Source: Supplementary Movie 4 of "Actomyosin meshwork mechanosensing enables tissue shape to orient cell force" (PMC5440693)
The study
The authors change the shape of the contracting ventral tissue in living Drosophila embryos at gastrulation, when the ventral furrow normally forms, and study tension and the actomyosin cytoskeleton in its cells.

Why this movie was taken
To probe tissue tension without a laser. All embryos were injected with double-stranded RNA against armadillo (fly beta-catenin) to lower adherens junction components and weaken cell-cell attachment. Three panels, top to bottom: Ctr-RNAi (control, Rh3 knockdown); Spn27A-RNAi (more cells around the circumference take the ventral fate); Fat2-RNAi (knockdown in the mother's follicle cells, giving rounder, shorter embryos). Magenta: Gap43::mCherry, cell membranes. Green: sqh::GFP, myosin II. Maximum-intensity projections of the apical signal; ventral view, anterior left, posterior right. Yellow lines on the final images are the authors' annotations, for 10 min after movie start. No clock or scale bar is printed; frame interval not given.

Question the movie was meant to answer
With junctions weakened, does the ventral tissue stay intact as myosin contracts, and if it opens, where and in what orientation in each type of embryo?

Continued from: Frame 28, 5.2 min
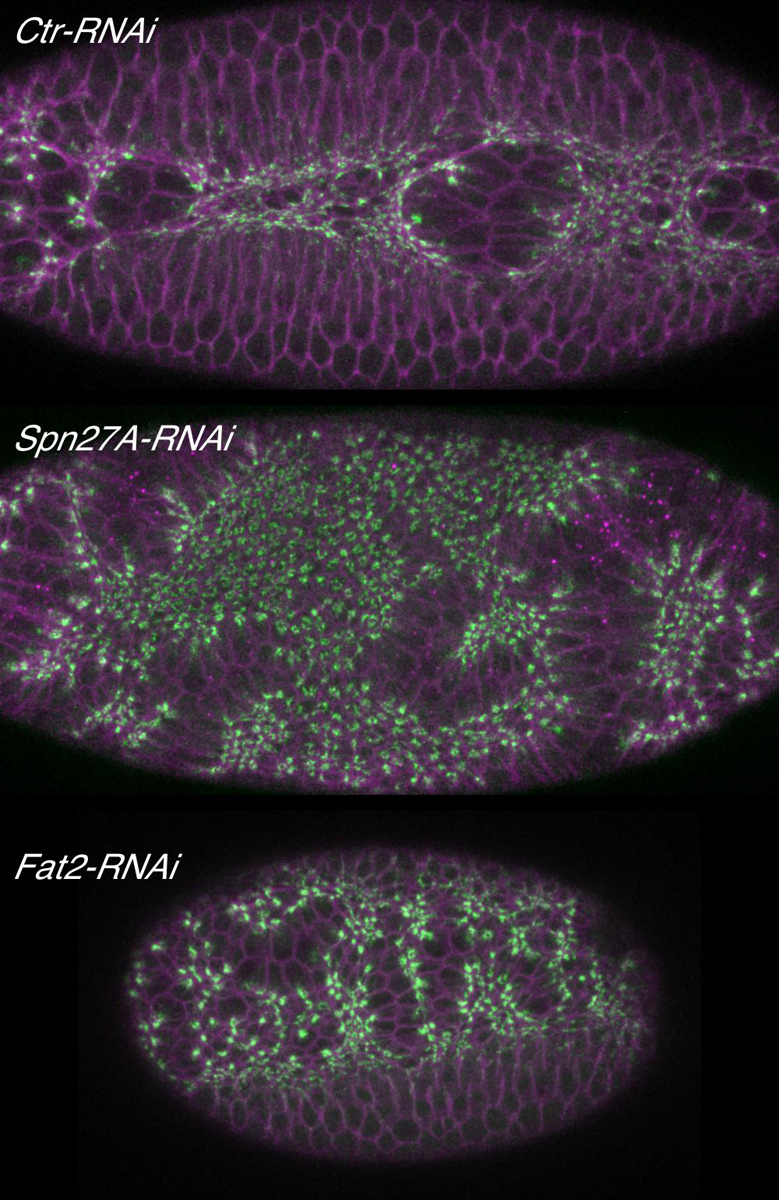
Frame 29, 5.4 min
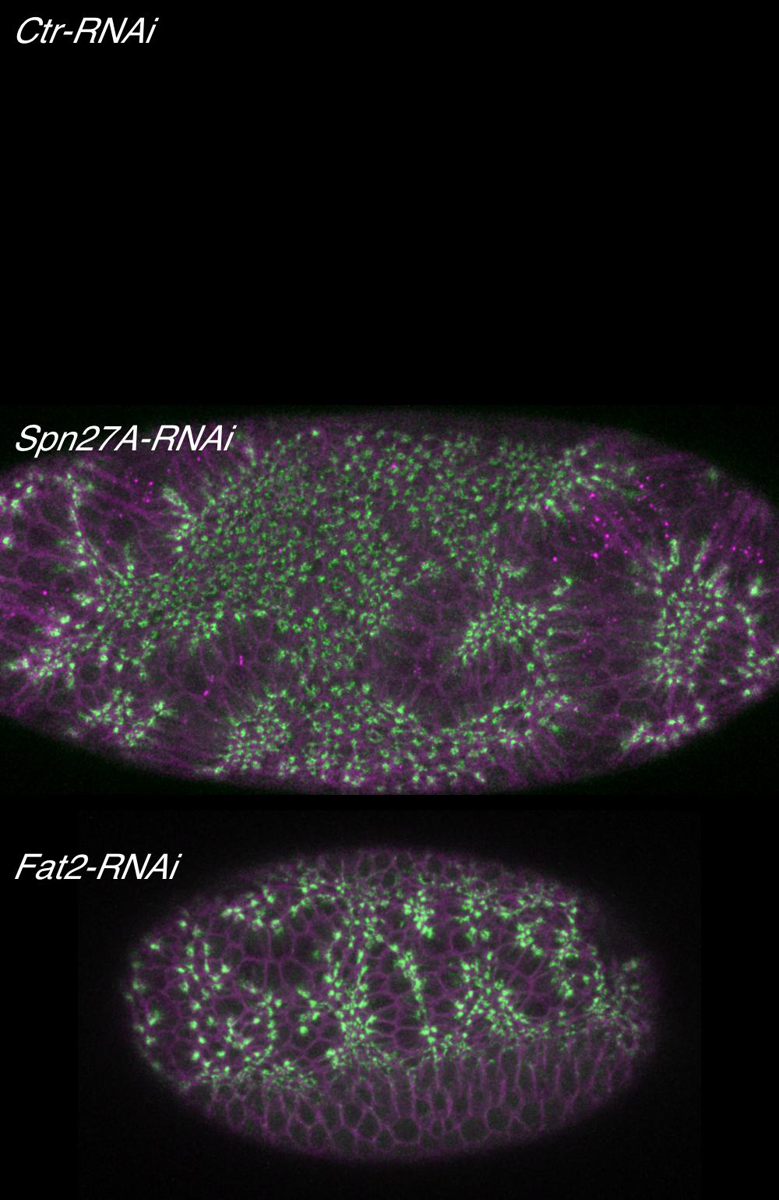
The Fat2-RNAi contractile network is still breaking and redistributing its load. The thin crosswise chain of contractile cells separates from the myosin-bright group at one end. That group becomes a compact cluster, while the remaining chain slants and stays linked toward the opposite edge of the band. Probably a weak link in the chain gave way, and each side was then drawn toward the connections it still had. One of the two clusters left by the central clump's split also loosens into a string of cells. Broad apices surround these pieces, and membranes still connect them, so the apical networks have uncoupled without clear cell detachment.

Spn27A-RNAi barely changes: its central sheet remains continuous and its openings keep their shapes, so the remaining connections are holding against contraction. The control recording has ended, so its blank panel says nothing about that embryo's tissue.

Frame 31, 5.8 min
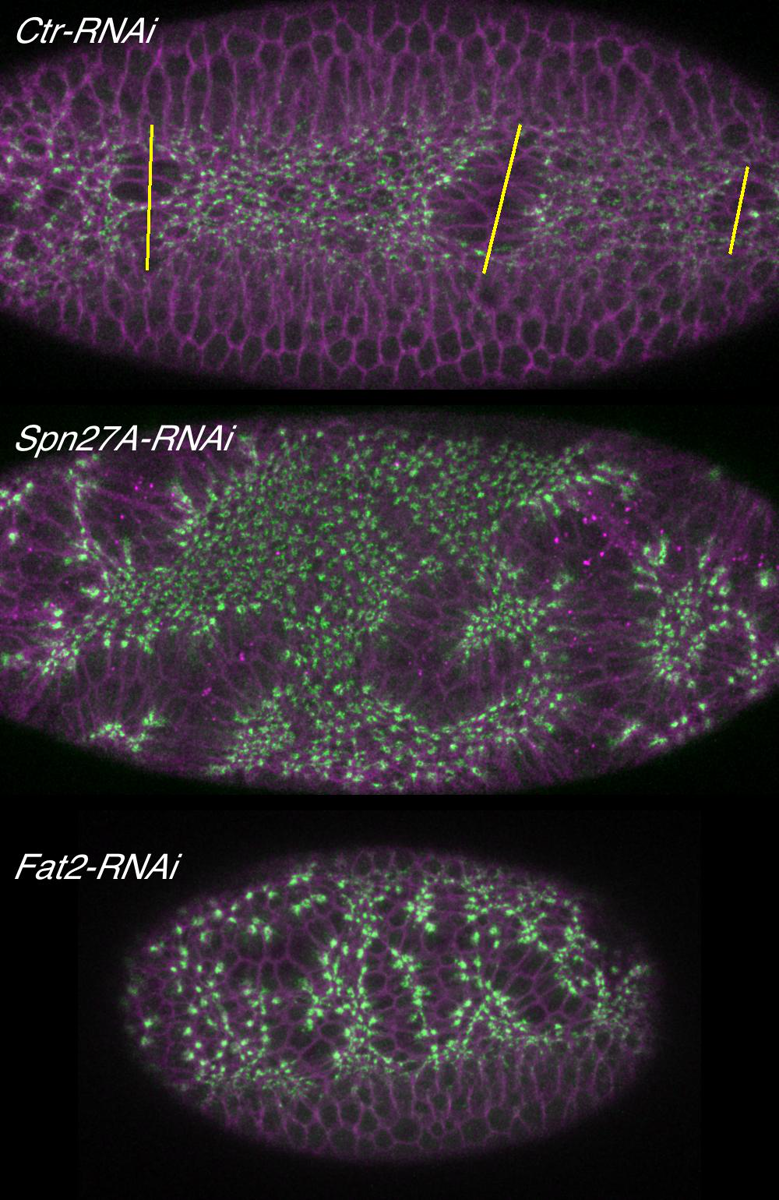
The contractile tissue in Spn27A-RNAi and Fat2-RNAi embryos is thinning into strands as weakened junctions keep yielding. In Spn27A-RNAi, the myosin-rich bridge joining the central sheet to the lateral contractile tissue narrows between neighbouring openings, and cells at the margins of the posterior cluster peel away from its tight core, with broader apices exposed between them. The large central sheet holds. In Fat2-RNAi, clumps open into strings around rounded apices, leaving a mesh with links in several directions, as expected without one dominant axis of pull.

The control has not healed: its panel returns to its state at about 3.5 min on these labels, with the segment between openings still continuous. The authors' lines mark three separations running across the band, within 14° of perpendicular to the long axis, while cells inside the central opening stretch along it. This pattern fits greater lengthwise tension. If this view is 10 min after the recording began, the labels understate the control's time nearly threefold. Successive images then lie about half a minute apart, too far apart to resolve elastic recoil, so the openings' growth over several images must involve continued contraction.

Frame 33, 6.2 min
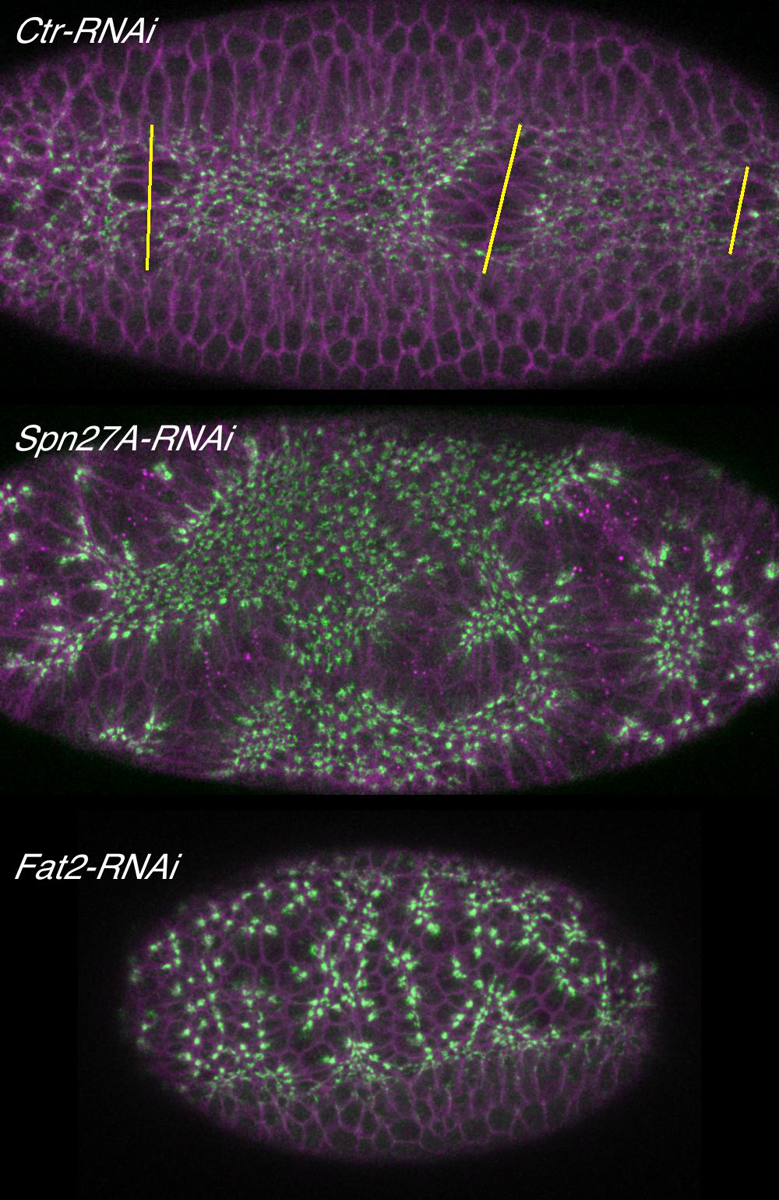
The last crosswise connections in the contractile network are now giving way, so the fragments pull apart across the embryo as well as along it. In Fat2-RNAi, a chain of myosin-bright cells that spanned the band breaks near one lateral edge. The gap opens mostly between 5.8 and 6.0 min and then widens further, while the chain's remnant at the edge gathers into a compact cluster. Broad apices appear between the two pieces. Probably a loaded link failed and each side was drawn toward its remaining attachments, showing that this embryo also carried substantial crosswise tension.

In Spn27A-RNAi, a narrow myosin-poor gap begins to cross the thinning bridge between the central sheet and the lateral contractile tissue, although the two sides still lie close together. The posterior cluster keeps its closely packed core as more of the cells behind it come away, so cohesion within the core outlasts its outer connections.

Membranes still span the gaps, so uncoupled apical myosin remains likelier than holes. The control panel is a held annotated image and adds nothing new.

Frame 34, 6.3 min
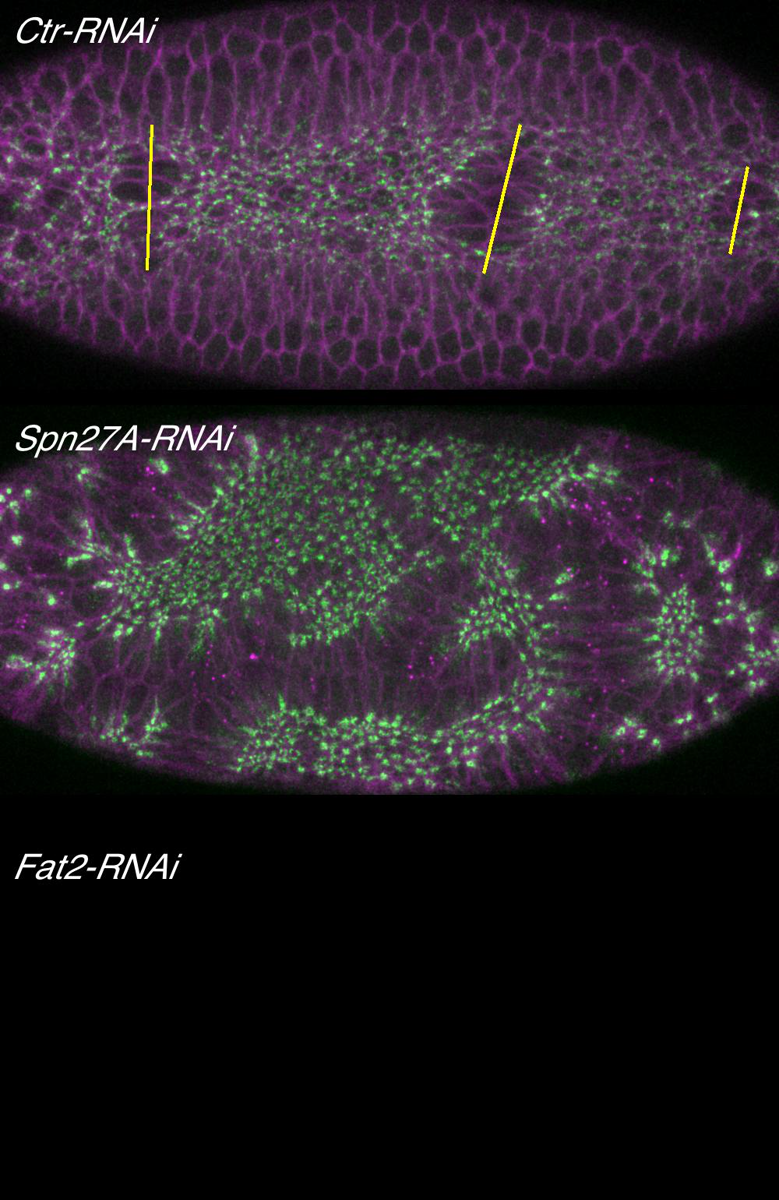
The Spn27A-RNAi bridge between the central sheet and the lateral contractile tissue has now parted completely, so the openings on either side join into one long myosin-poor zone. The sheet and the lateral tissue draw back from each other across the embryo, and the lateral cells gather into a denser, smoother-edged band. Cells between them are drawn out crosswise and their membranes still span the zone, so they probably remain attached but are stretched passively between the two contracting sides.

Near the anterior end, a contractile group that was connected to the central sheet separates and compacts, with stretched cells left between. Each piece therefore probably shortens once neighbouring pull is lost. The curved chain behind the central opening still links to the lateral band, and most of the large sheet stays continuous. This widened mesoderm thus also carries substantial crosswise tension, with local differences in direction.

The Fat2-RNAi recording has ended, so its blank panel says nothing about tissue, and the control image is still held.

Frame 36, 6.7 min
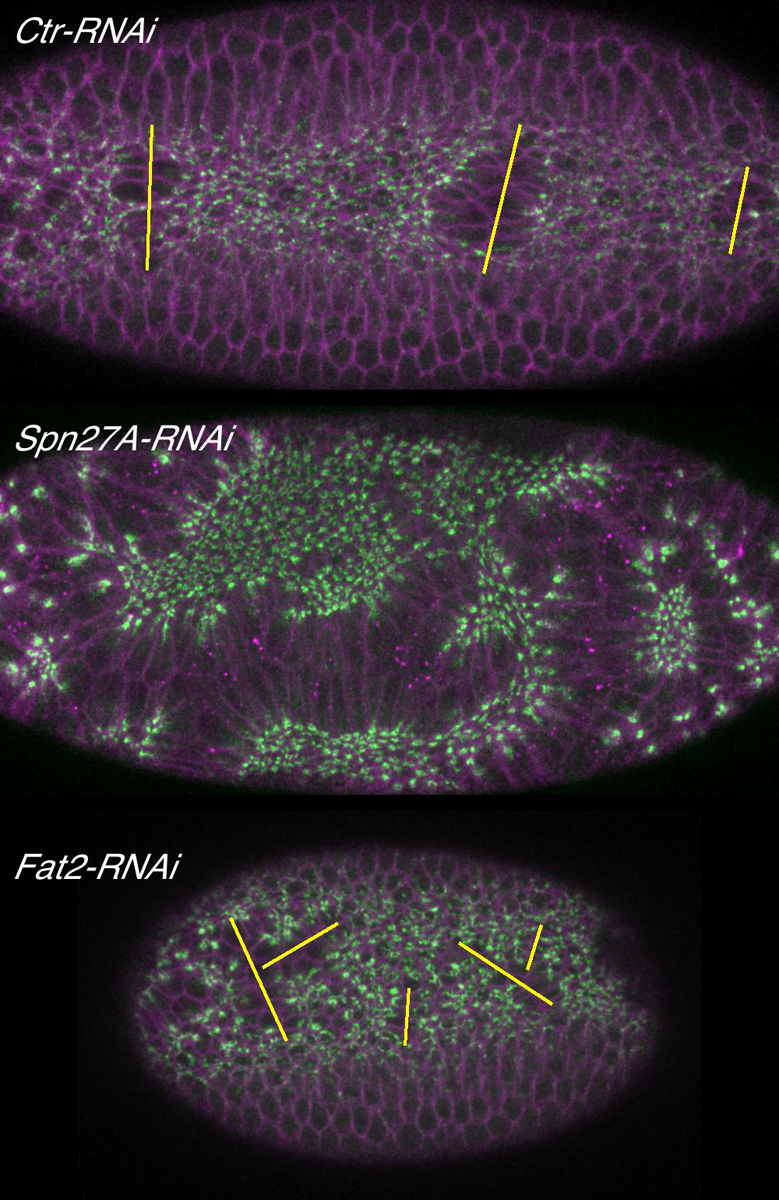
The Spn27A-RNAi fragments keep contracting and stretching the tissue between them, but almost no new link breaks. The central sheet and lateral band draw further in, leaving denser myosin and sharper edges, while the myosin-poor cells between them lengthen crosswise. Membranes still cross that zone, so these cells probably carry load passively. The posterior cluster also narrows along the long axis, away from its stretched neighbours, and the opening behind the central sheet widens, leaving only a thin myosin link from the sheet to the curved chain.

The Fat2-RNAi panel returns to its less fragmented state at 10 min, matching about 3.8 min on these labels, with myosin still covering much of the band. The authors mark five separations there: three within about 25° of crosswise and two only 30–33° from the long axis, whereas the control's three all run across its band. If sheets part perpendicular to the greatest pull, tension in the rounder embryo varies more in direction. On this calibration the Fat2-RNAi and control recordings lasted about equally long, near 15–16 min, so longer contraction does not explain Fat2-RNAi's greater fragmentation. The control image is unchanged.

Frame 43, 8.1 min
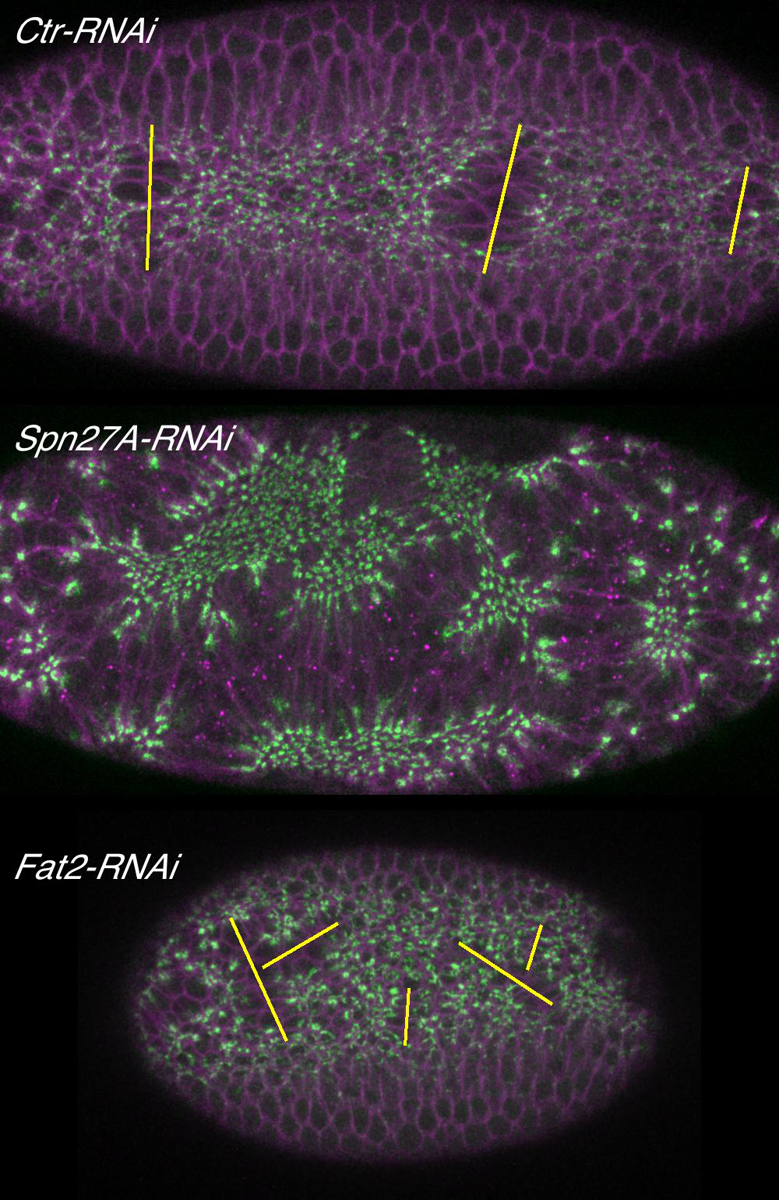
The large Spn27A-RNAi central sheet, which I had described as holding, now fails from within. A myosin-poor opening appears in its posterior part near one lateral edge around 7.3 min, then widens through 8.1 min. The sheet draws apart along the long axis into a broad anterior piece and a narrow posterior strand, with a central clump still joined to the anterior piece. Probably continued contraction overloaded weak junctions that had held until now.

The curved chain also breaks from the opposite lateral band, mostly between 7.3 and 7.7 min. Its free end shortens toward the star-shaped group and leaves a small compact remnant, so this link had carried crosswise pull. Lengthwise and crosswise failures within one embryo again argue against a single tension axis. The posterior cluster loosens, exposing broader apices, so its earlier compaction was not stable. Faint membranes still cross the gaps, favouring uncoupled apical networks over holes.

The control and Fat2-RNAi images remain held.

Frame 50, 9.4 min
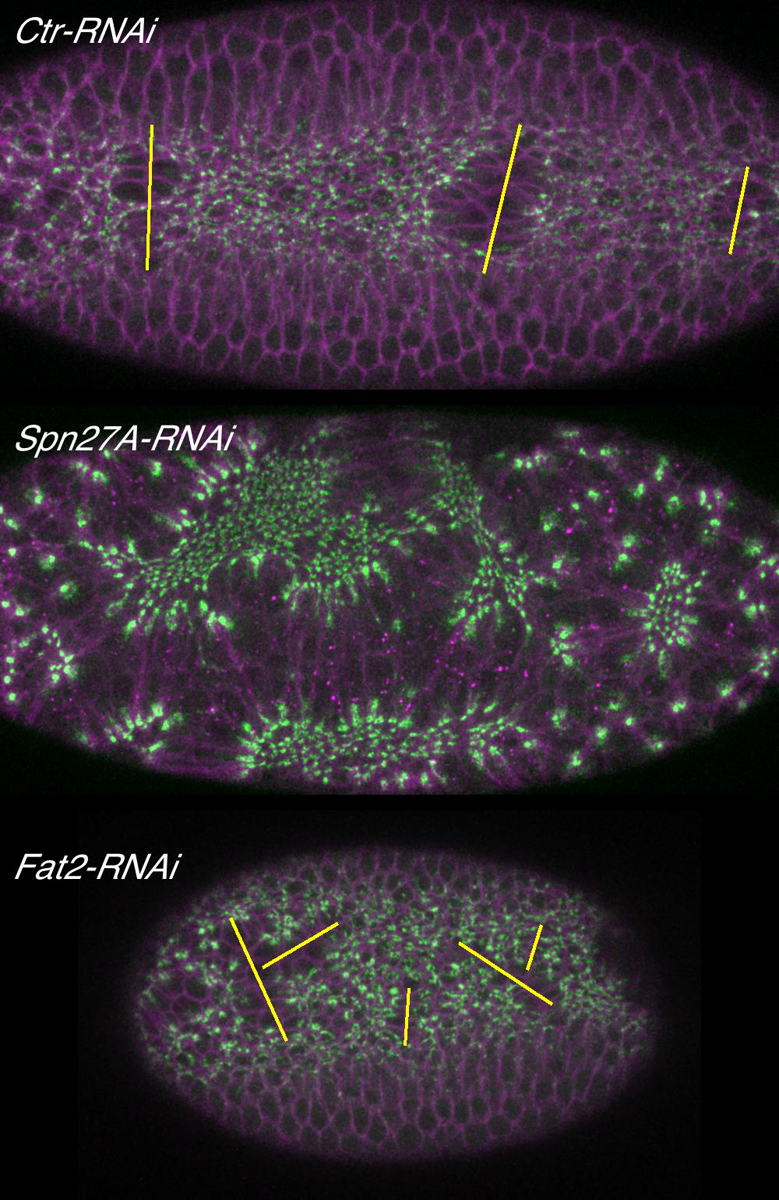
Contraction in the Spn27A-RNAi embryo is now resolving into separate centres, each pulling on the stretched cells around it. The opening within the former central sheet keeps widening along the long axis, gradually rather than in a jump. The posterior strand draws away from the anterior piece and narrows, leaving only a thin line of myosin-bright cells linking it to the central clump. The strand also loses its arm to the posterior lateral cells, mostly between 8.5 and 8.8 min, and those cells break into small groups. Probably the strand was loaded from several sides, and this weak link failed next.

The posterior cluster rounds up and stays looser than its earlier narrow form, with neighbouring membranes radiating from it, as expected for a nearly isolated centre pulling in all directions. Elsewhere in the posterior, myosin remains in single cells or pairs between broad, myosin-poor apices, so contractility outlasts tissue-wide coupling. In other embryos lacking junction function, ventral apices likewise rupture apart and contract one by one, joined only by membrane tethers [PMC11321041]; the membranes still crossing the gaps here may include such tethers. The control and Fat2-RNAi images remain held.

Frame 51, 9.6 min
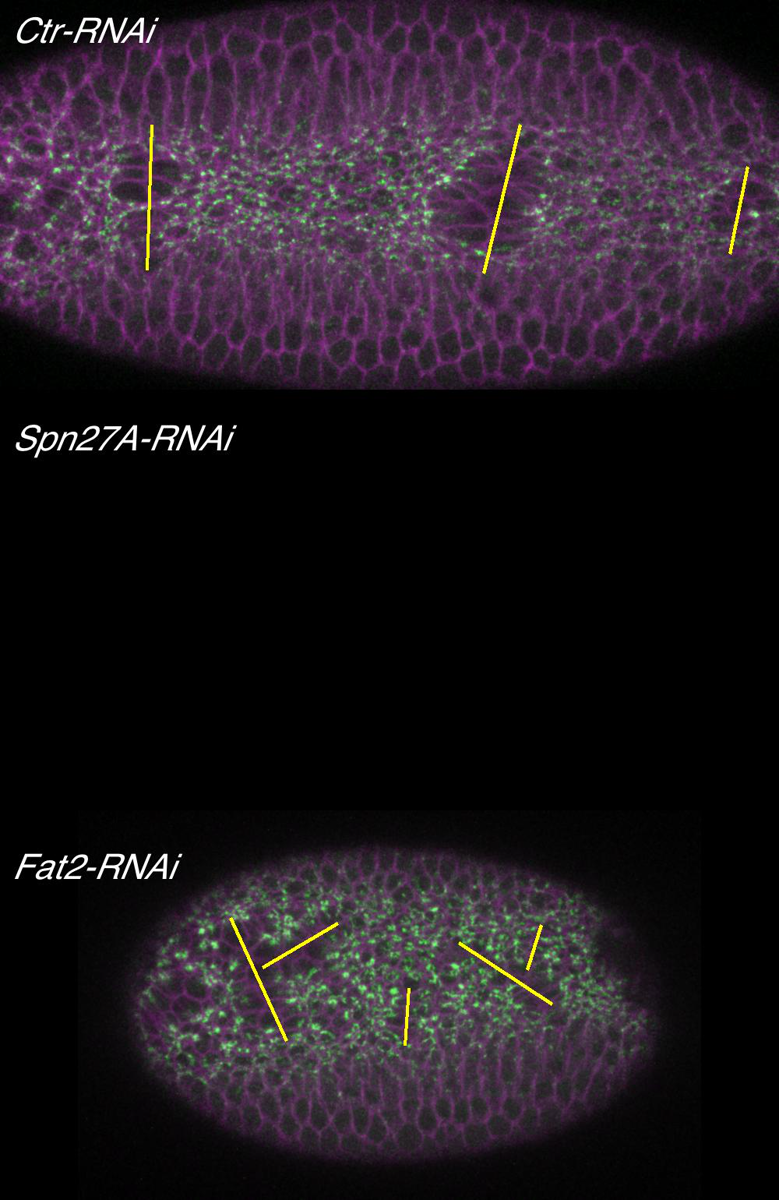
No new tissue behaviour can be read here: the Spn27A-RNAi recording has ended, so its blank panel does not mean that the embryo lost myosin or collapsed. When last seen, its contractile cells were still rich in myosin but split into several centres, with myosin-poor cells stretched between them. The motor was therefore still present when the network came apart, which fits failing coupling better than fading contractility.

The three recordings stop at different times, control first and Spn27A-RNAi last. Some of the extra fragmentation I described in Spn27A-RNAi may therefore reflect longer contraction on weak junctions rather than its widened mesoderm alone. The 10 min views are the fairer comparison. The control and Fat2-RNAi views are still held: the control's separations all run across its band, as expected if lengthwise tension dominates, while Fat2-RNAi's are more varied in direction.

